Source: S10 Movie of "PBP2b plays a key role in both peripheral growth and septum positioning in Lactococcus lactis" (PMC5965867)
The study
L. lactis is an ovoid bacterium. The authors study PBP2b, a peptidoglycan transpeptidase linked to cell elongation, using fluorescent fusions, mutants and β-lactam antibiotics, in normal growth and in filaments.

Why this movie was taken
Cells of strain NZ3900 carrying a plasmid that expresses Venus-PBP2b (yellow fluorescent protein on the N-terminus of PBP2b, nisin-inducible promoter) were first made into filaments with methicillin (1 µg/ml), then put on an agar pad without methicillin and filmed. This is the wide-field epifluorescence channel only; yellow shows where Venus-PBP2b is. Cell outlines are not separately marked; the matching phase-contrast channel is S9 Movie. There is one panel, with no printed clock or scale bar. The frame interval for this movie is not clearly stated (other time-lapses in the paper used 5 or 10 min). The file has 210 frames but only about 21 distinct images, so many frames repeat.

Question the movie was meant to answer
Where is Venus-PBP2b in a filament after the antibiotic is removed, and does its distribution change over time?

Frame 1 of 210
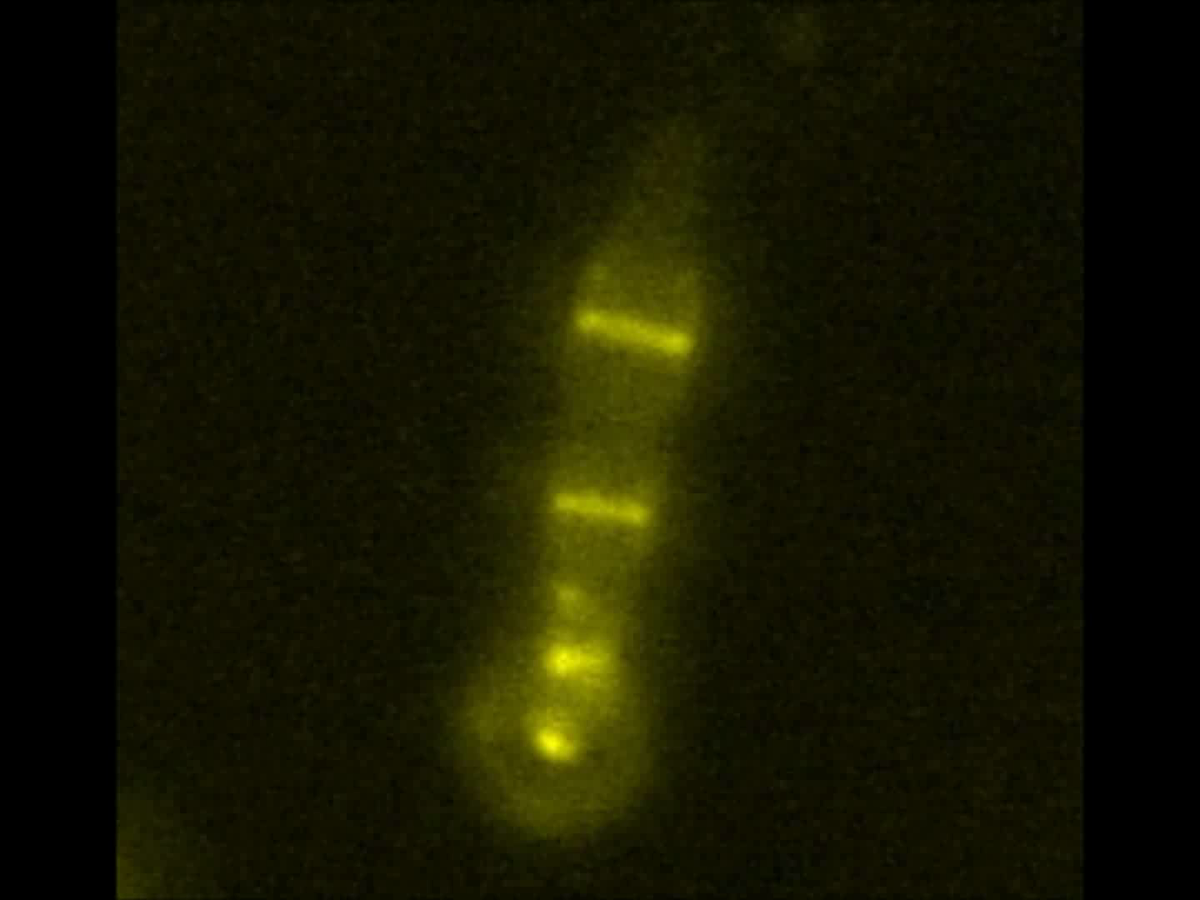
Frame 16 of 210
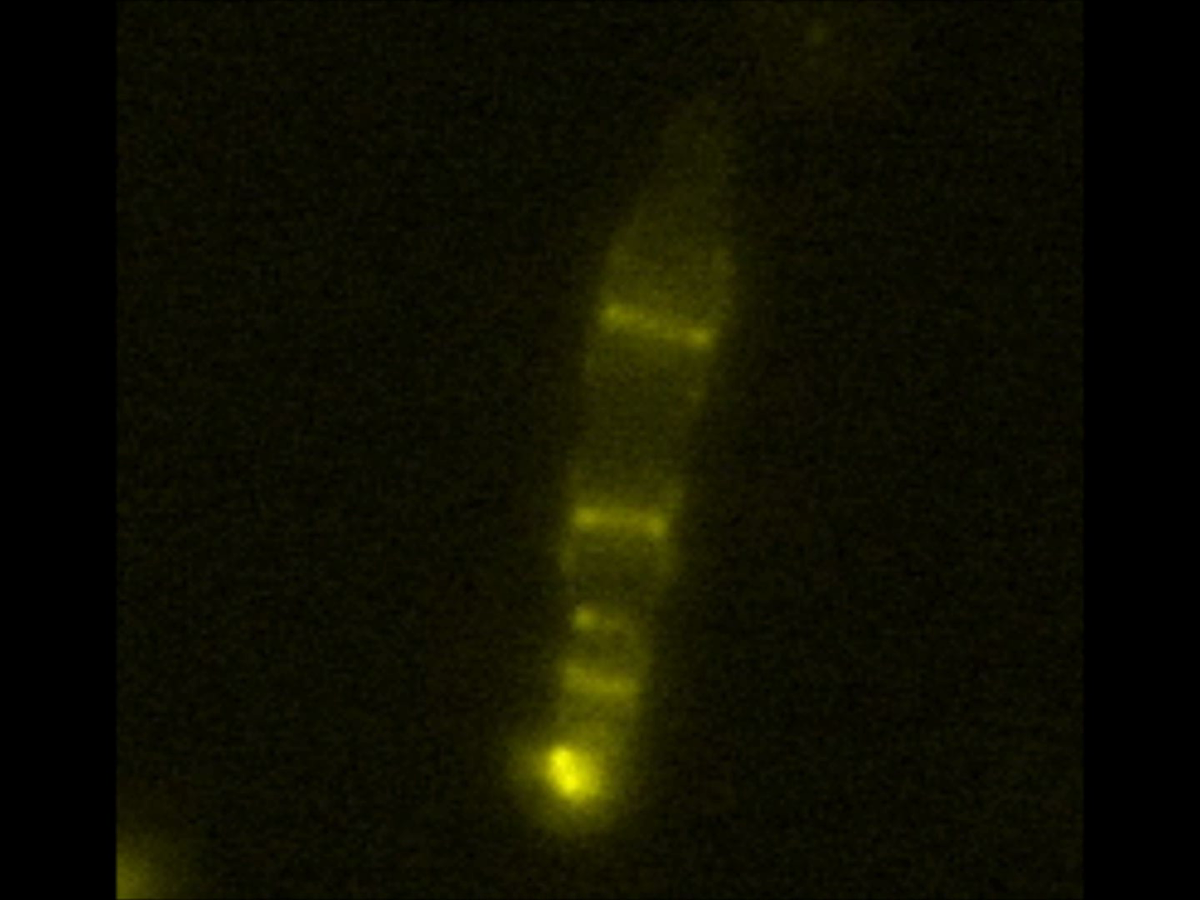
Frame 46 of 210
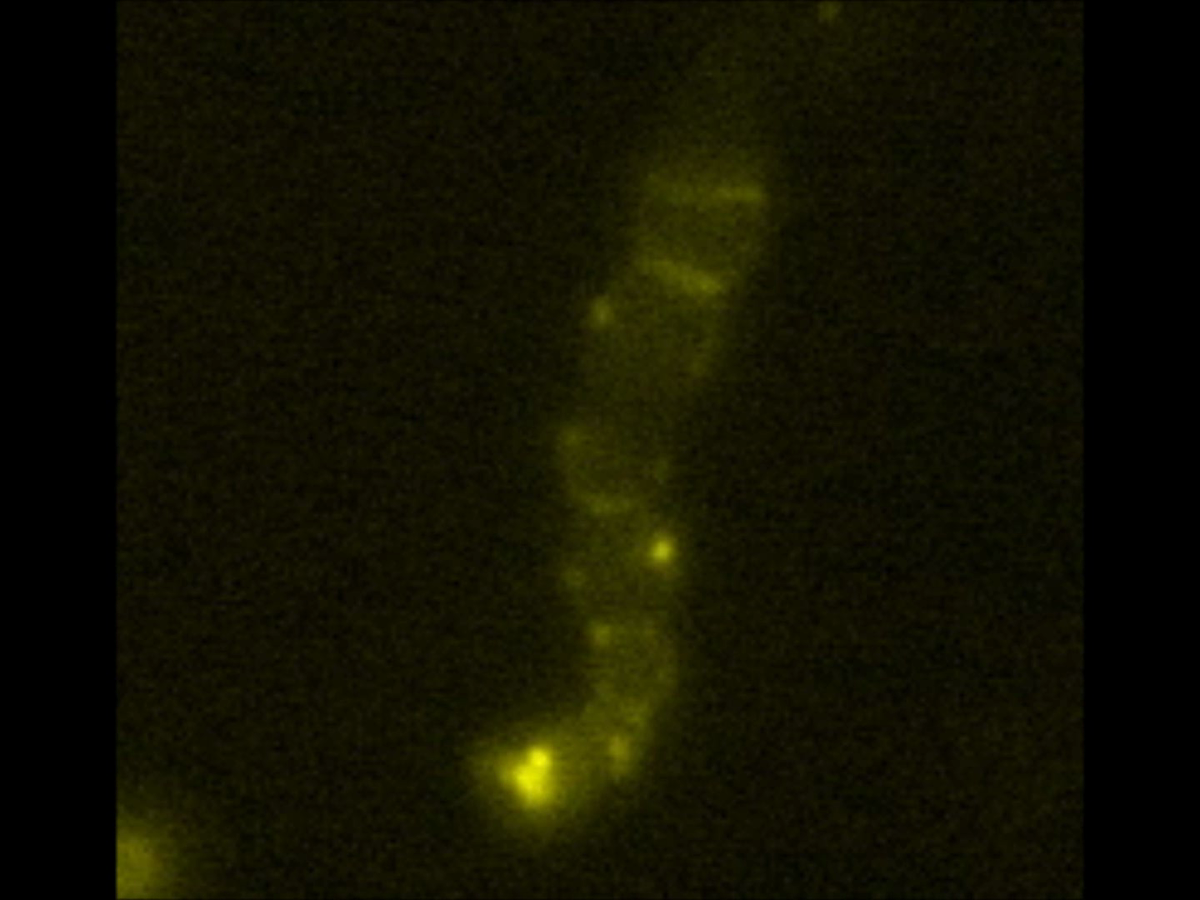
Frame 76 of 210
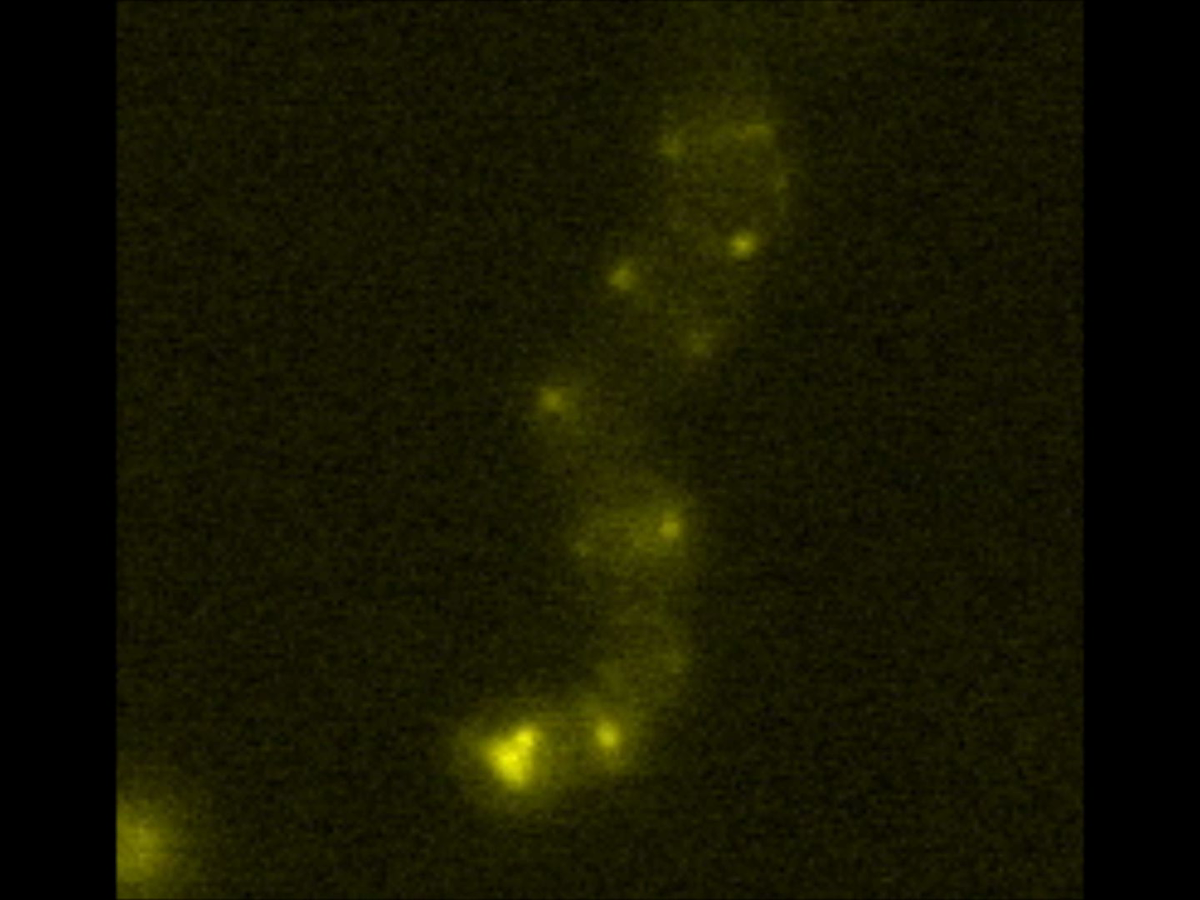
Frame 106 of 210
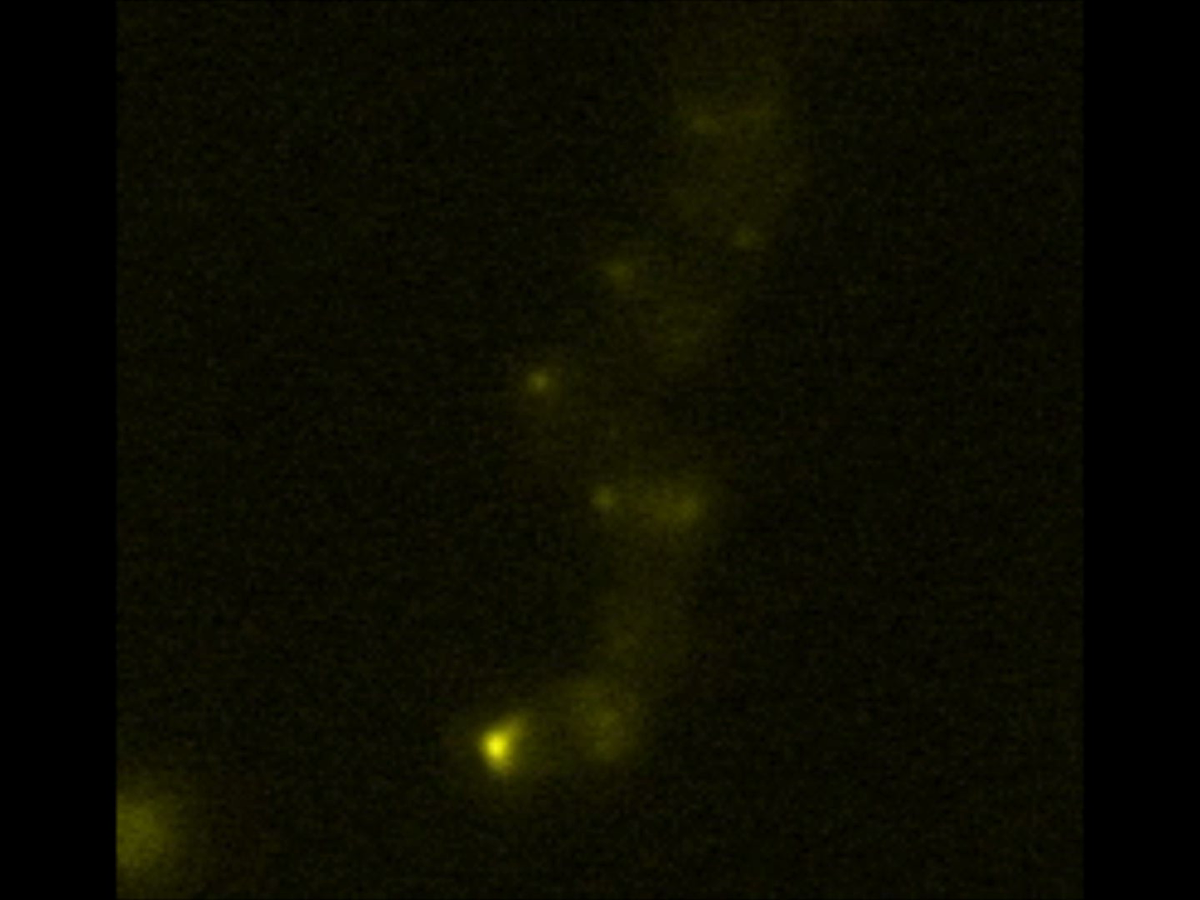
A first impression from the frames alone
New Venus-PBP2b sites flank an old band before its division ends and seem to move away from it. Frames: faint wall spots already flank the second band at 16. They sit a little farther from it at 34, and farther again at 46, when the parent band is short and constricted between brighter pairs. The outer old band also gains a full band on one side and weaker spots on the other. Knowledge: in pneumococcus, MapZ and FtsZ rings separate from the septum early in division. Inference: PBP2b, usually treated as a midcell elongation enzyme, may follow daughter-site markers while the parent site is still closing. Wall growth between fixed marks could give the same widening.

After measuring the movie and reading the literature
Wall enzyme spots flank a closing division site
In one recovering Lactococcus filament, spots of the wall enzyme PBP2b sit on both sides of two older bands and get farther from them while those sites are still narrowing, which the authors already show; whether the spots are simply carried by wall growth remains unsettled.

Three tests that the mechanism needs cannot be run: no second PBP2b filament, no two-colour movie with FtsZ or MapZ, and no wall label. A fourth, comparison with the cell outline, came out mixed.

After methicillin is removed, this chain-like Lactococcus filament divides at sites marked by bands of Venus-PBP2b. The reader saw fainter spots either side of two bands, farther away with time. That is seen in 2 of 2 bands and 4 of 4 successive images, in one filament. The movie has 14 distinct images, 10 min apart when matched to Fig 5B. At the second band the mean distances rise from 38 to 56.5 px above and 40.5 to 61.5 px below, while the outline there narrows from 87 to 43 px. The outer band behaves similarly, and its upper flank becomes a full band. 'New' is too strong: that flank is already detectable in the blurred first image, and the weakest block-16 spot (z 6.5) is close to the false-positive level.

Do the spots travel, or does wall between them grow? At the second band, averaged over both sides, spots part as far as the bulges do: ratio 0.94-1.02 at five outline thresholds. But the left spots separate more than the left bulges (131 against 108 px at block 61) and the right spots less (105 against 136 px). Bending may explain this; I have not shown it. At the outer band the spots exceed the bulges throughout (ratio 1.22-1.38), and its upper site outruns its bulge. So the growth account fits one band of two, on average only. I put it at about 45%, with real movement along the wall still open.

PBP2b occupying both daughter sites before the parent closes is thus supported here. Following MapZ or FtsZ is inference. Both FtsZ reversion movies show multiple separating rings by eye, but the measured doublet was not a flank case.

The paper reports the main point: bands segregate into 'secondary parietal foci or lateral bands', marked on this filament in Fig 5B, drawn in Fig 5C and profiled in S8 Fig. Its Fig 9 shows only FtsZ in the lateral rings, and S4 Fig shows PBP2b at mid-cell in 87 normal constricting cells, with weak signal hidden by the scale. In pneumococcus, MapZ moves outward with peripheral growth, and PBP2b is known at septum and daughter equators. What is left as new is an inconclusive outline comparison.

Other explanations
1. PBP2b sites move faster than the wall: about 25%. For: outer band ratio 1.22-1.38 and the left side of the second band. Against: second-band mean tracks the bulges, its right side lags them, and the outer end is tapered and swelling, so its width maximum is a poor landmark. Not excluded.
2. Mixed or undecidable because bulges are poor landmarks: about 30%. For: the side-split disagreement.
3. Membrane edge brightness at the widest points instead of recruitment: about 10%. For: second-band spots lie near bulges and are dim at block 16. Against: local maxima up to z 48-75 and one full cross-band at block 46; the outer-band spots are away from the width maxima.
4. Focus or display scaling: about 5% for the distances. Block 1 is blurred and scaling varies, so first appearance and brightness are unsafe.
5. Aggregates of an overexpressed fusion: not excluded for the brightest single spots; no untagged or low-expression movie is available.
Rivals 1-2 concern why the distance grows, and 3-5 whether the sites are real, so the percentages are not one sum.

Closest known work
Nearest: PMC5965867 (source, opened), same filament and same flanking foci. Left as new: only the bulge comparison, which is inconclusive.
PMC6386697 (opened at passages): in pneumococcus, MapZ rings are moved by peripheral wall growth toward daughter equators, FtsZ/FtsA/EzrA follow early, while PBP2x and several other wall-synthesis proteins leave the septum late; PBP2b is shown beside the inner PBP2x ring at the septum. Same: early sites separating with growth. Differs: species, no filaments, early movers are not PBP2b.
PMC10653890 (opened at passages): pneumococcal PBP2b at septum and daughter equators, delayed without CopD. Differs: population heatmaps, no reverting filament.
PMC4931243 and PMC8687745: abstracts only.

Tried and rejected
Automatic registration failed in blocks 1 and 16; a fixed shift was used, and separations do not depend on it. One-dimensional edge profiles missed the weak block-16 flanks; two-dimensional detection found them and the obvious parent bands at z 33-39. The interior noise in a check was too small to be meaningful and was dropped. The 'gap' count printed in a check ran on my hand-picked spot list and has no value; I used the full list in a check. My earlier statement that the second band's spots ride on the bulges is withdrawn as a firm claim after the side-split in a check. The S8 FtsZ doublet was rejected as a flanking control.

